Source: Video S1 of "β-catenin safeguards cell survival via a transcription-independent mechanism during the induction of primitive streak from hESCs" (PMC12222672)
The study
The authors induce human embryonic stem cells (hESCs) towards primitive streak, the earliest mesendodermal stage, and study cell death during that step and the part β-catenin plays in it. They use a monolayer protocol that can be continued towards cardiomyocytes.

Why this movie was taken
It is part of the validation of the differentiation protocol (with Figure S1). It shows one culture of H1 hESCs, with no knockout stated, at differentiation day 10. Cells were grown to confluence on Matrigel, given CHIR99021 (6 µmol/L) in CDM3 medium for two days, then the WNT inhibitor IWR-1 (5 µmol/L) on days 3 and 4, then CDM3 alone. Single greyscale panel, apparently transmitted light; no fluorescent marker is mentioned. 38 frames, 640 by 480 pixels. Frame interval, duration, magnification and scale are not given; no clock or scale bar is visible in the two frames seen.

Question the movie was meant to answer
What does the culture look like and how does it behave at day 10 of the protocol?

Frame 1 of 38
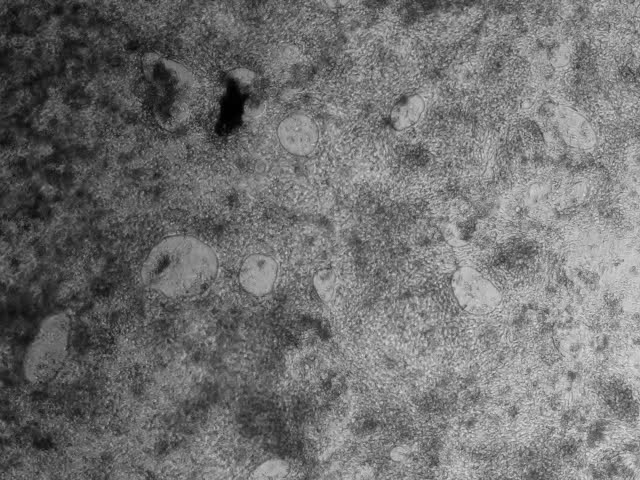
The culture is a sheet of hESC-derived cells at day 10, well past the primitive-streak step the study is about. CHIR99021 inhibits GSK3, so β-catenin escapes degradation and drives WNT target genes that push pluripotent cells into mesendoderm. IWR-1 then stabilises Axin and lowers β-catenin again, which in other work steers mesoderm towards the cardiac lineage. If that worked here, many cells should now have sarcomeres and be electrically coupled through gap junctions, so a calcium wave would make neighbours shorten together. The movie can test that functional outcome; a still frame cannot, and no marker identifies cell type.

For now, the cells form a crowded, continuous layer in which single outlines are hard to trace. Darker patches, where more light is lost, are probably places where cells have piled up into several layers. Rounded clear areas with smooth rims interrupt the sheet. They may be gaps whose edges are rounded by tension in the surrounding cells, or fluid-filled cavities; small dark bodies inside some could be cells or debris. One nearly opaque clump is probably a dense aggregate or dead material. The sheet has therefore survived in bulk despite any earlier death, and its clear rims offer good places to look for contraction.

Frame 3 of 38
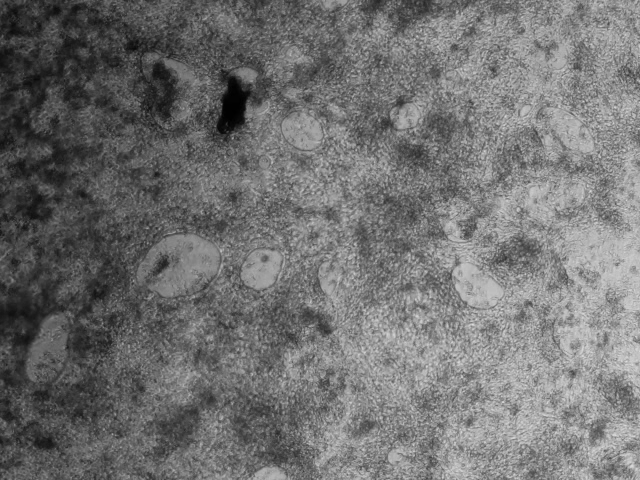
The sheet is deforming under internal force, as groups of cells shorten and pull on mechanically linked neighbours. Tissue around the upper-middle cavity is squeezed: the cavity loses its elongated shape, mostly in the first step, ends about 14% smaller and rounder, and the cells around it look darker, as bunched or thickened cells would. In the second step the centre of the sheet is squeezed too, while the upper-right tissue lengthens, so the compressed zone is moving inward. The lower sheet is stretched meanwhile. The largest cavity widens, the rims beside it move up, and the lower-edge rim moves down by a similar distance. The far-left cavity barely moves and the opaque clump is only tugged slightly. Such uneven motion rules out stage drift alone.

Actomyosin in sarcomeres is the probable motor given the protocol, but slower, non-muscle myosin tension could do the same if frames are far apart. A heartbeat-like twitch needs relaxation and repetition, and no full return is visible yet. Cavity rims are compliant boundaries that report strain, but do not show which cells generate it.

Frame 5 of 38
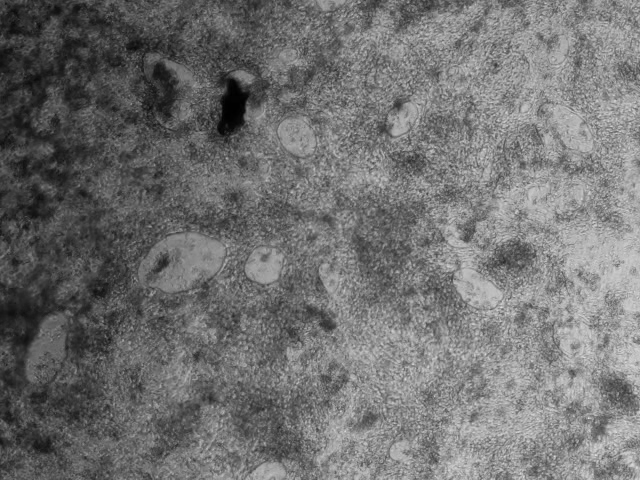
Parts of the sheet now reverse their deformation while the squeezed zone moves on, which makes contraction followed by relaxation more likely than one-way remodelling. The upper-middle cavity regains its area and its longer, slanted shape, and the round cavity to its left moves back down. The central tissue is most compressed in the first step and already spreading in the second, when the tissue around the largest cavity's neighbour is squeezed instead and that cavity becomes smaller and rounder. The largest cavity is drawn out toward this zone and flattens. The far-left cavity and clump still move little. Different regions are therefore at different phases, as expected if contraction spreads from group to group.

The central tissue darkens as the rims around it converge, probably because cells there bunch together or thicken. Streaked, softer texture there midway suggests movement fast enough to blur within an exposure, which would favour sarcomeric twitching over slow cortical tension, though a focus change could contribute. One reversal is not yet a rhythm, and without timing no beat rate can be given.

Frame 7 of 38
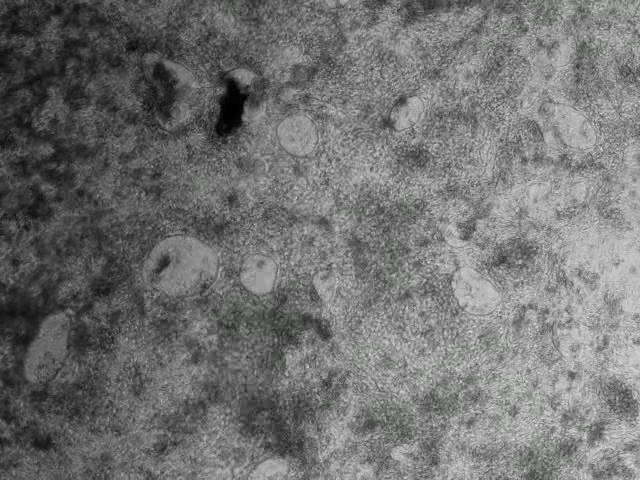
The sheet completes one contraction cycle: cells in the lower tissue are squeezed and darken in turn, and by frame 7 the rims are almost back where they were in frame 1. The squeezed zone moves from around the largest cavity's neighbour in the first step to the tissue below it in the second. The largest cavity loses its stretch at nearly constant height, its left rim returning first and its right rim after, so that stretch is recoverable. The upper-middle cavity keeps its long oval shape and only moves up as the tissue around it stays relaxed.

The largest cavity's neighbour and the narrow cavity move down and left, the right-hand cavity becomes taller and rounder, and the far-left cavity and clump hardly move. In the second step the upper-right tissue is also squeezed again, so a new contraction probably begins there before the lower one has ended. Elastic recoil from cells and matrix could return the rims once myosin releases actin, but rims alone cannot separate recoil from pull by neighbours. One completed cycle does not establish a regular beat.

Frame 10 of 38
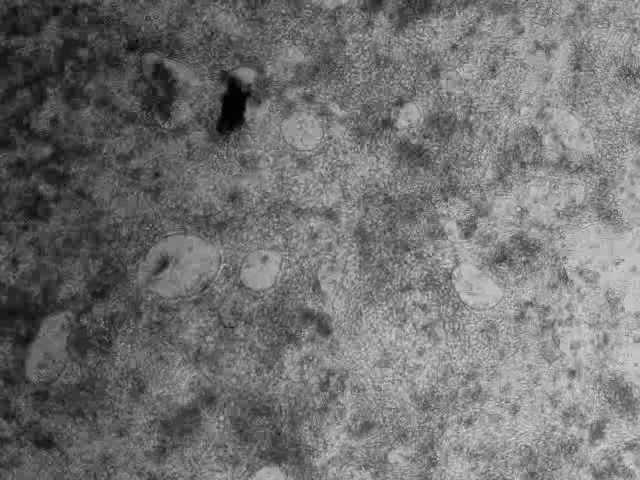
The upper tissue contracts again, starting a second cycle, as the lower tissue lets go. Nothing moves over the first step because the frame is repeated, so it is no biological pause. In the next two, the upper-middle cavity shrinks from a slanted oval to a smaller, rounder opening, the round cavity to its left shifts right and up, and the tissue between them and toward the right edge is squeezed and darkens. This convergence repeats the state of frame 3, six distinct frames earlier.

Below, the lower-edge rim moves down and the largest cavity's neighbour moves up and widens as the tissue between them lengthens. The largest cavity widens mainly to the left, toward tissue at its lower left that shrinks and darkens in the same step. Late-contracting cells there are probably pulling its rim, while the upper group pulls on the other side. The far-left cavity stays almost still. Quick, local and repeated shortening fits twitching cardiomyocytes better than steady cortical tension, though heavy compression limits what the texture can show.

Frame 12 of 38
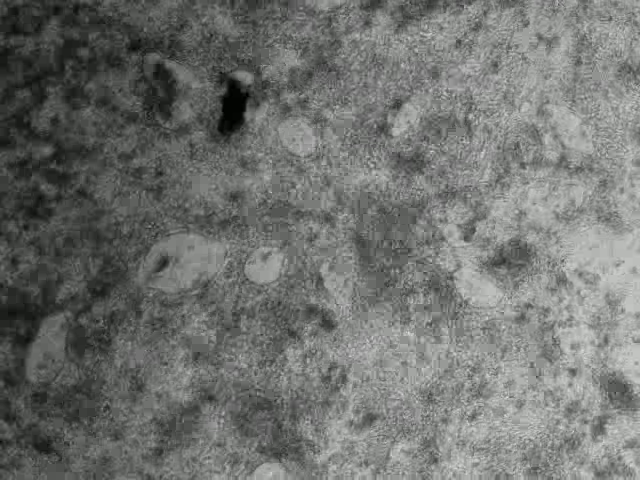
Contraction passes from the upper tissue into the centre of the sheet, the same state as at frame 5. Around the upper-middle cavity the tissue relaxes, and the cavity lengthens into a slanted oval, while the round cavity to its left slides back left and down. The central tissue is most squeezed in the first step; in the second the squeezed zone reaches the largest cavity's neighbour and the tissue at the lower right. Meanwhile the largest cavity widens to the right and flattens, as its neighbour and the narrow cavity are drawn toward the centre.

This upper-first, centre-next order has now appeared twice, which fits repeated spread of excitation through coupled cells, although elastic lag in passive tissue could contribute. Because compression appears in one region after another rather than in a fixed place, the contractile region is broader than the area around the upper-middle cavity. Video compression has erased much of the central texture, so its darkening is weak evidence here, and no sarcomeres or calcium are visible to confirm cardiomyocytes.

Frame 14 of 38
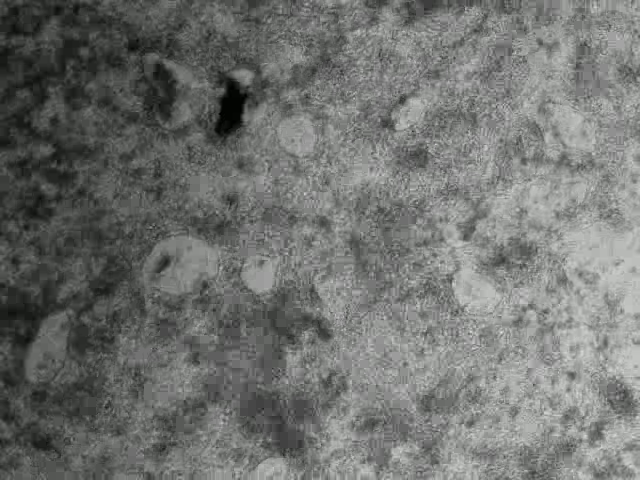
Contraction reaches the lower tissue and the sheet gives back its rightward stretch, repeating the phase seen at frame 7. The tissue around the largest cavity's neighbour is squeezed in the first step and the tissue below it in the second. The neighbour first narrows, then moves down and left, while the lower-edge rim moves up, so cells between them are probably shortening. The largest cavity's left rim returns first and its right rim second, leaving it rounder. The right-hand cavity moves down and then fills out across its slant, and the upper-middle cavity moves up as a full oval.

As at frame 7, the upper-right tissue is squeezed again by the second step. The same phases have now come twice in the same order, six distinct frames apart once the repeated frame is set aside, which suggests a regular beat, though two cycles cannot prove it. In cardiomyocytes, relaxation follows calcium removal into the sarcoplasmic reticulum and out of the cell, letting stretched cells and matrix recoil. The new dark patch in the lower tissue is blocky from compression but lies where the rims converge.

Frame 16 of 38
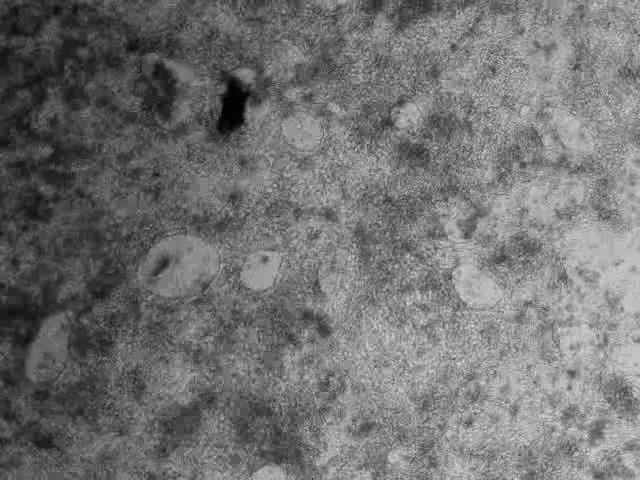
The upper tissue starts a third contraction while the lower tissue lengthens. As at frame 10, the upper-middle cavity shrinks and rounds over both steps, and the round cavity to its left moves right and up through both. The largest cavity's neighbour moves up and widens, mainly in the second step, as the lower-edge rim moves down. Contractions around frames 3, 10 and 16 are six distinct frames apart each time, which makes a regular beat more convincing. Non-muscle tension would be unlikely to repeat this evenly, so cardiomyocytes are the probable motor, with calcium-triggered actin–myosin cycling underneath.

The tissue between the neighbour and the lower-edge rim is now relaxing and being stretched. The last part of the sheet to shorten lies at the lower left, which is squeezed as the largest cavity's left rim is drawn that way, while the next contraction is already under way above. One contraction has therefore not left the sheet before the next is well advanced. Delay between coupled groups fits this, but separate pacemakers with similar rates could also produce it.

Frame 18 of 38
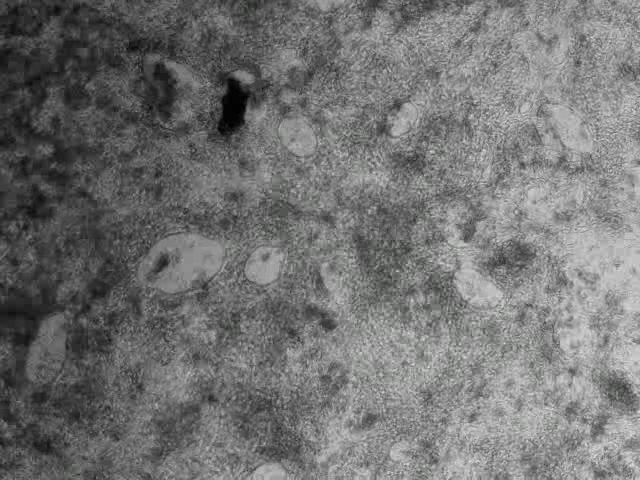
Contraction passes from the upper tissue to the centre for the third time, the same state as at frames 5 and 12. In the first step the central tissue is squeezed hard while the upper-middle cavity is still small and round; the round cavity to its left is pressed into an oval. Only in the second does the upper-middle cavity lengthen into a slanted oval and the round one slide left and down. The largest cavity widens toward the centre and flattens, and its neighbour moves right and up. The narrow and right-hand cavities rise in the first step and turn down in the second, as the squeezed zone passes them toward the lower tissue.

This phase has now recurred every six distinct frames, matching the contraction intervals and making a regular beat firmer. Central shortening that starts before most of the upper release is hard to explain by recoil alone, so coupled cardiomyocyte groups probably pass activity along, although lagging passive tissue could contribute. Without the frame interval, widely spaced sampling could also make a faster beat look this slow.

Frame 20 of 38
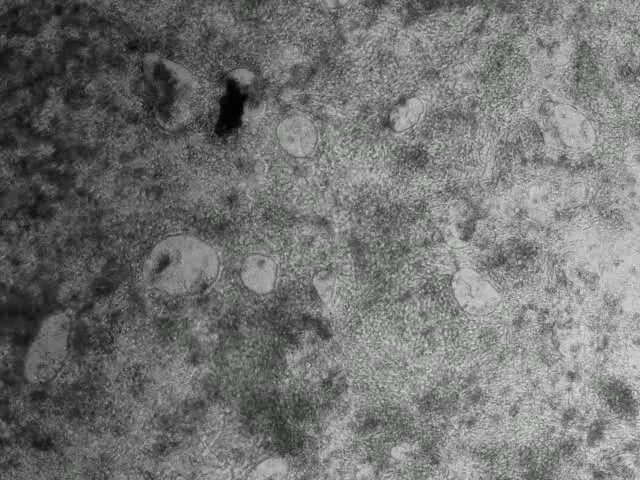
Contraction moves into the lower group of cells as the tissue above it relaxes, so the phase of frames 7 and 14 has now come round a third time. Tissue around the largest cavity's neighbour is squeezed in the first step and tissue below it in the second. The neighbour moves steadily down and left as the lower-edge rim moves up, and the tissue between them darkens. The largest cavity narrows and rounds, its left rim returning first and its right rim second, while the upper-middle cavity rises as a full oval. The darkening follows the converging rims in every pass so far, which makes bunching or thickening of shortening cells more plausible than an effect of compression alone.

This repeated convergence favours active shortening below over simple recoil. By the second step the upper-right tissue is also squeezed, so contraction is present at both ends of the sheet with relaxed tissue between. Within each cycle of six distinct frames it then seems to cross the sheet as a band rather than swap between two groups, as delayed conduction between coupled cardiomyocytes would produce.

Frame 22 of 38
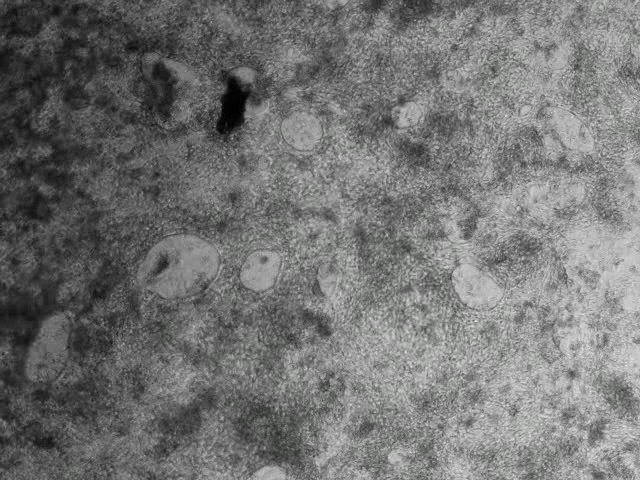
The upper tissue contracts for a fourth time as the lower group relaxes. The squeezed zone moves in from the upper right: the upper-middle cavity shrinks from an oval to a small, rounder opening, mainly in the second step, while the round cavity to its left is drawn right and up. Contractions near frames 3, 10, 16 and 22 now give three intervals of six distinct frames, so a regular beat is well supported, although its true rate remains unknown.

Below, the lower-edge rim moves down from the first step as the largest cavity's neighbour moves up and widens, so the tissue squeezed at frame 20 is being stretched again. It also becomes paler, which fits shortened cells spreading out. The largest cavity again widens mostly to the left, as in the earlier cycles at frames 10 and 16. Pull from above does not easily explain that. Tissue at its lower left is squeezed and darkens in the same step, so late-shortening cells there are probably pulling on the rim.

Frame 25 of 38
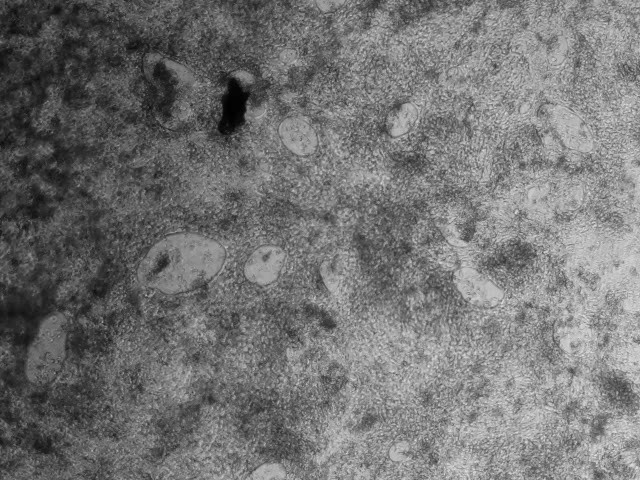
Contraction crosses from the upper tissue into the centre, so the phase of frames 5, 12 and 18 returns on schedule. In the first step the central tissue is squeezed and darkens while the upper-middle cavity stays small and round and the round cavity to its left is pressed into an oval. The middle step shows almost nothing because the frame is nearly repeated. Only in the last does the upper-middle cavity lengthen into a slanted oval and the round one slide left and down. The largest cavity's right rim and its neighbour move right, and the neighbour also rises. This pull follows the leftward widening at frame 22, so opposite sides of the largest cavity are loaded in sequence.

The right-hand cavity rises and then drops in the last step, as it did at frame 18, while the narrow cavity is still moving up. By then the squeezed zone reaches the tissue below the right-hand cavity. Repetition of this order favours spread through coupled cells over independently drifting pacemakers, although passive lag could contribute. Sharper texture in the last frame probably reflects compression, so the newly clear outlines are not new structures.

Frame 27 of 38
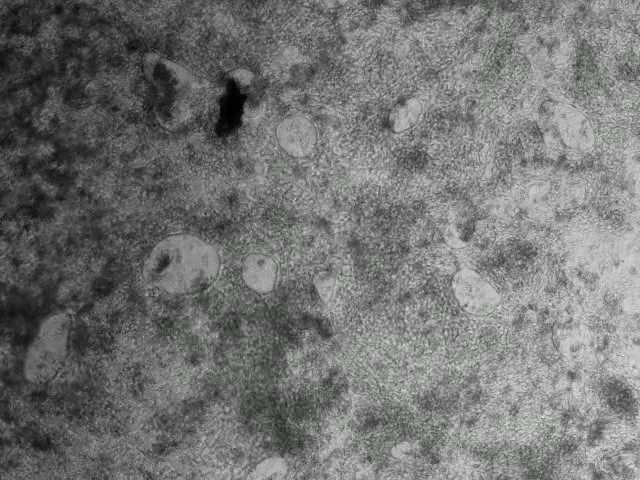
The lower group of cells contracts again as the tissue above it relaxes, the phase of frames 7, 14 and 20 returning after another six distinct frames. The tissue around the largest cavity's neighbour is squeezed in the first step, and the tissue below it in the second. The neighbour already moves down in the first and continues down and left in the second, while the lower-edge rim moves up through both. The largest cavity's left rim starts back in the first step, but its right rim lets go only in the second, as the upper-middle cavity rises. Because the squeeze starts before most of this release, active shortening below is likelier than recoil alone.

The squeezed tissue darkens where and when it shrinks, which makes bunching or thickening of shortening cells more credible. In the second step the upper-right tissue begins the next contraction. Four returns in the same order show a stable activation pattern, which fits cardiomyocytes held together by electrical coupling, with one region probably setting the pace. Contraction always enters the view from the upper right, so that region may lie there or beyond, but without calcium or voltage signals neither pacemaker site nor conduction path is known.

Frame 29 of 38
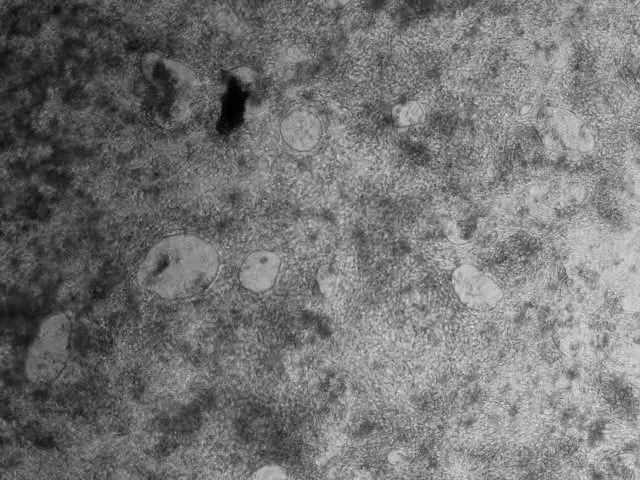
The upper tissue contracts for a fifth time, after the lower group has begun to relax. In the first step the lower-edge rim moves down and the largest cavity's neighbour broadens, while the upper-middle cavity is still oval. Only in the second does that cavity shrink and round up; the round cavity to its left is drawn right and up through both steps. The lower release therefore probably starts as cells lower their calcium and cross-bridges detach, before strong pull from above adds stretch.

The largest cavity again widens to the left over both steps, as tissue at its lower left is squeezed and darkens. This repeats the pattern of frame 22 and favours active shortening there over simple recoil. The tissue below the neighbour pales again as it lengthens. Contractions near frames 3, 10, 16, 22 and 29 keep a rhythm of six distinct frames, consistent with sustained pacemaker activity in cardiomyocytes.

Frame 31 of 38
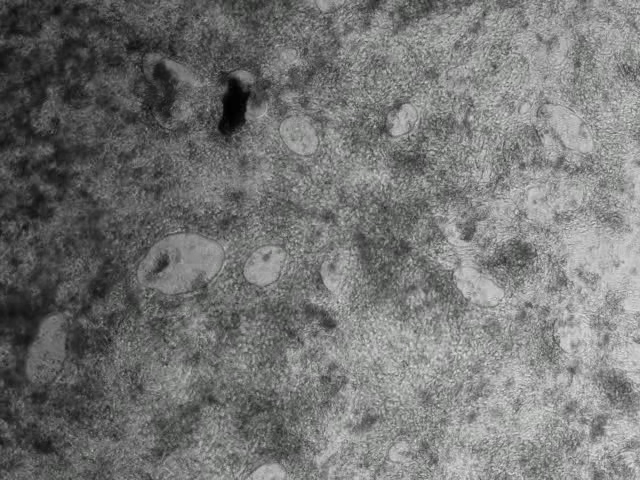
The centre of the sheet is probably taking over the contraction as the upper tissue relaxes, so the phase of frames 5, 12, 18 and 25 returns six frames after its last appearance. The handover overlaps. In the first step the narrow cavity opens, its neighbour moves right and up and the round cavity starts to elongate, while the upper-middle cavity stays small. Only in the second does that cavity lengthen into a slanted oval and the round one slide left and down. Pull that starts before most of the upper release favours active central shortening over simple elastic lag.

Central tissue also darkens as rims above it move down and those to its lower left move up, while the dark areas around the upper-middle cavity fade. Fine texture survives better here than at frame 12, so bunched or thickened cells are more plausible, although a focus change could contribute. This shift fits excitation passing from upper to central cardiomyocytes, but only calcium or voltage imaging could show it directly.

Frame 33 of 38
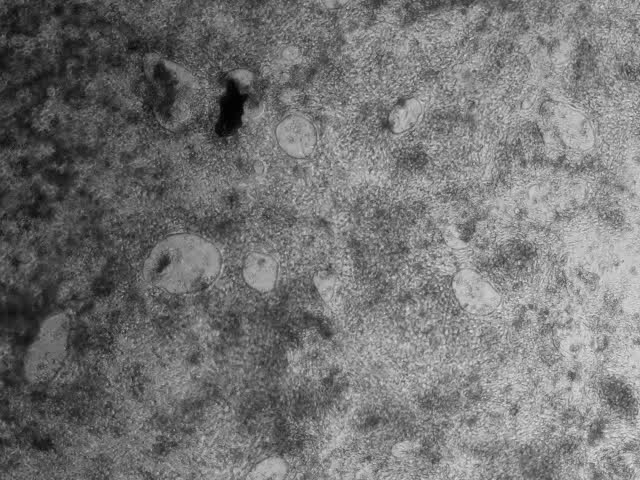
The lower group of cells contracts for a fifth time while the tissue above it relaxes, so the phase of frames 7, 14, 20 and 27 returns after six frames. The order matches the last cycle. In the first step the narrow cavity moves down, its neighbour narrows, and the tissue below them begins to be squeezed and darken. In the second the largest cavity loses most of its stretch and becomes rounder, as its neighbour drops and the upper-middle cavity rises. Pull below again precedes most of the release, supporting active shortening there.

Upper contractions (3, 10, 16, 22, 29) and lower ones both come every six distinct frames, with the lower following by four each time; the two longer gaps contain repeated frames. Independent pacemakers would drift unless their rates were nearly identical, so the regions are probably locked together. The centre is squeezed between the upper and lower turns in every cycle, so one band of contraction probably travels through coupled cardiomyocytes, most simply by gap junctions. Mechanical coupling could contribute, and sparse sampling means the movie cannot prove which end leads.

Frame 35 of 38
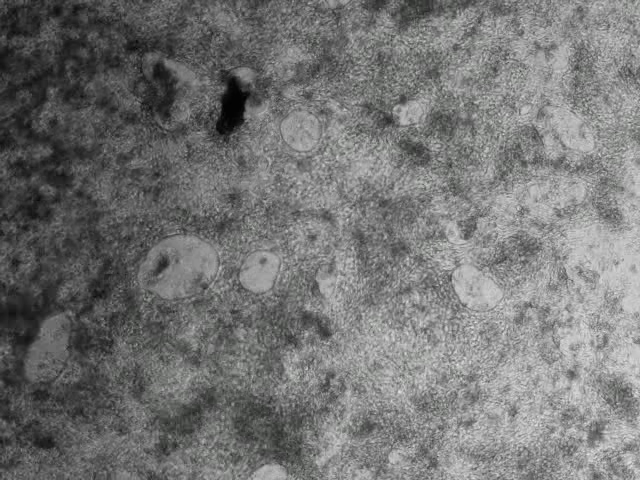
The upper tissue contracts for a sixth time, six frames after the last, while the lower group relaxes again ahead of it. In the first step the largest cavity's neighbour broadens and the lower-edge rim moves down, while the upper-middle cavity stays oval. Only in the second does that cavity shrink and round up as the neighbour rises; the round cavity is drawn right and up through both.

The tissue beneath the neighbour pales as it lengthens, and the squeezed, darkened zone moves farther down and left. There tissue shrinks by roughly a tenth while the lower-edge rim moves down and left beside it. The largest cavity's lower rim sags in the first step and its left rim is pulled left over both, with most of the net widening in the second. The same has happened at this phase in earlier cycles, so cardiomyocytes at the lower left are probably the last to shorten as each contraction leaves the view, although compression still blurs the patch. The regular upper rhythm still supports sustained pacemaker activity.

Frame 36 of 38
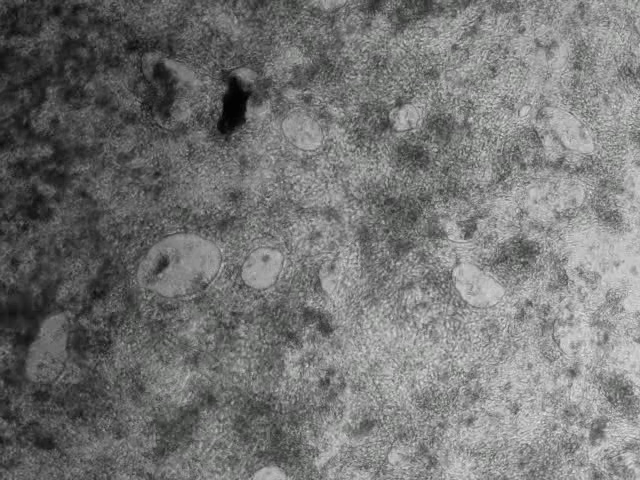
The centre of the sheet is probably starting to shorten before the upper tissue has let go, the same overlap as in the first step at frame 31. Rims converge on the tissue between the cavities: the upper-middle cavity moves down and left, the largest cavity's neighbour and the narrow cavity move right and up, and the right-hand cavity rises. The round cavity shifts slightly right and flattens into a tilted oval. The upper-middle cavity stays small and compact, so recoil of the upper group alone cannot easily explain this inward pull. Cardiomyocytes there are probably in their calcium-activated phase, although continued contraction just below that cavity could contribute.

The central tissue darkens where the rims converge, which fits bunching cells, as in each earlier cycle, while the upper-right tissue spreads again behind the contraction. The lower-left tissue also relaxes. The largest cavity now extends right while its left rim hardly moves, so the pull on its left at frame 35 is no longer increasing.

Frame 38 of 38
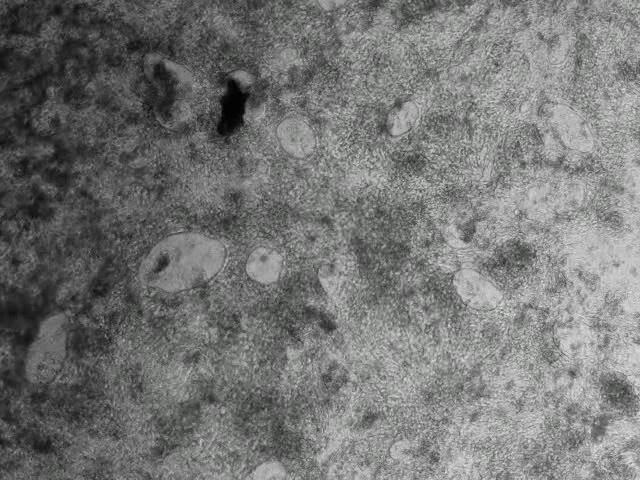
The upper tissue relaxes from its sixth contraction as shortening passes through the centre toward the lower group. The upper-middle cavity lengthens into a slanted oval, mostly in the first step, and the round cavity slides left and down. The largest cavity stretches right and flattens. Its neighbour is pulled right, then becomes smaller and rounder in the second step as the narrow cavity turns back down; the right-hand cavity drops throughout. The darkest, most squeezed tissue shifts from the centre to the neighbour and the lower right, as a moving contraction would. The movie ends as that contraction is entering the lower tissue.

The frame before this last one repeats the phase of frames 5, 12, 18, 25 and 31, and the last frame repeats frame 32, so the sheet keeps a beat of just over six distinct frames, with its true rate unknown. Sustained, ordered contraction strongly supports functional, coupled cardiomyocytes at day 10, as the protocol intends. The nearly still far-left region may be non-contractile or better anchored. Marker staining would be needed for identity and yield, and this single culture does not test β-catenin's role in cell death.

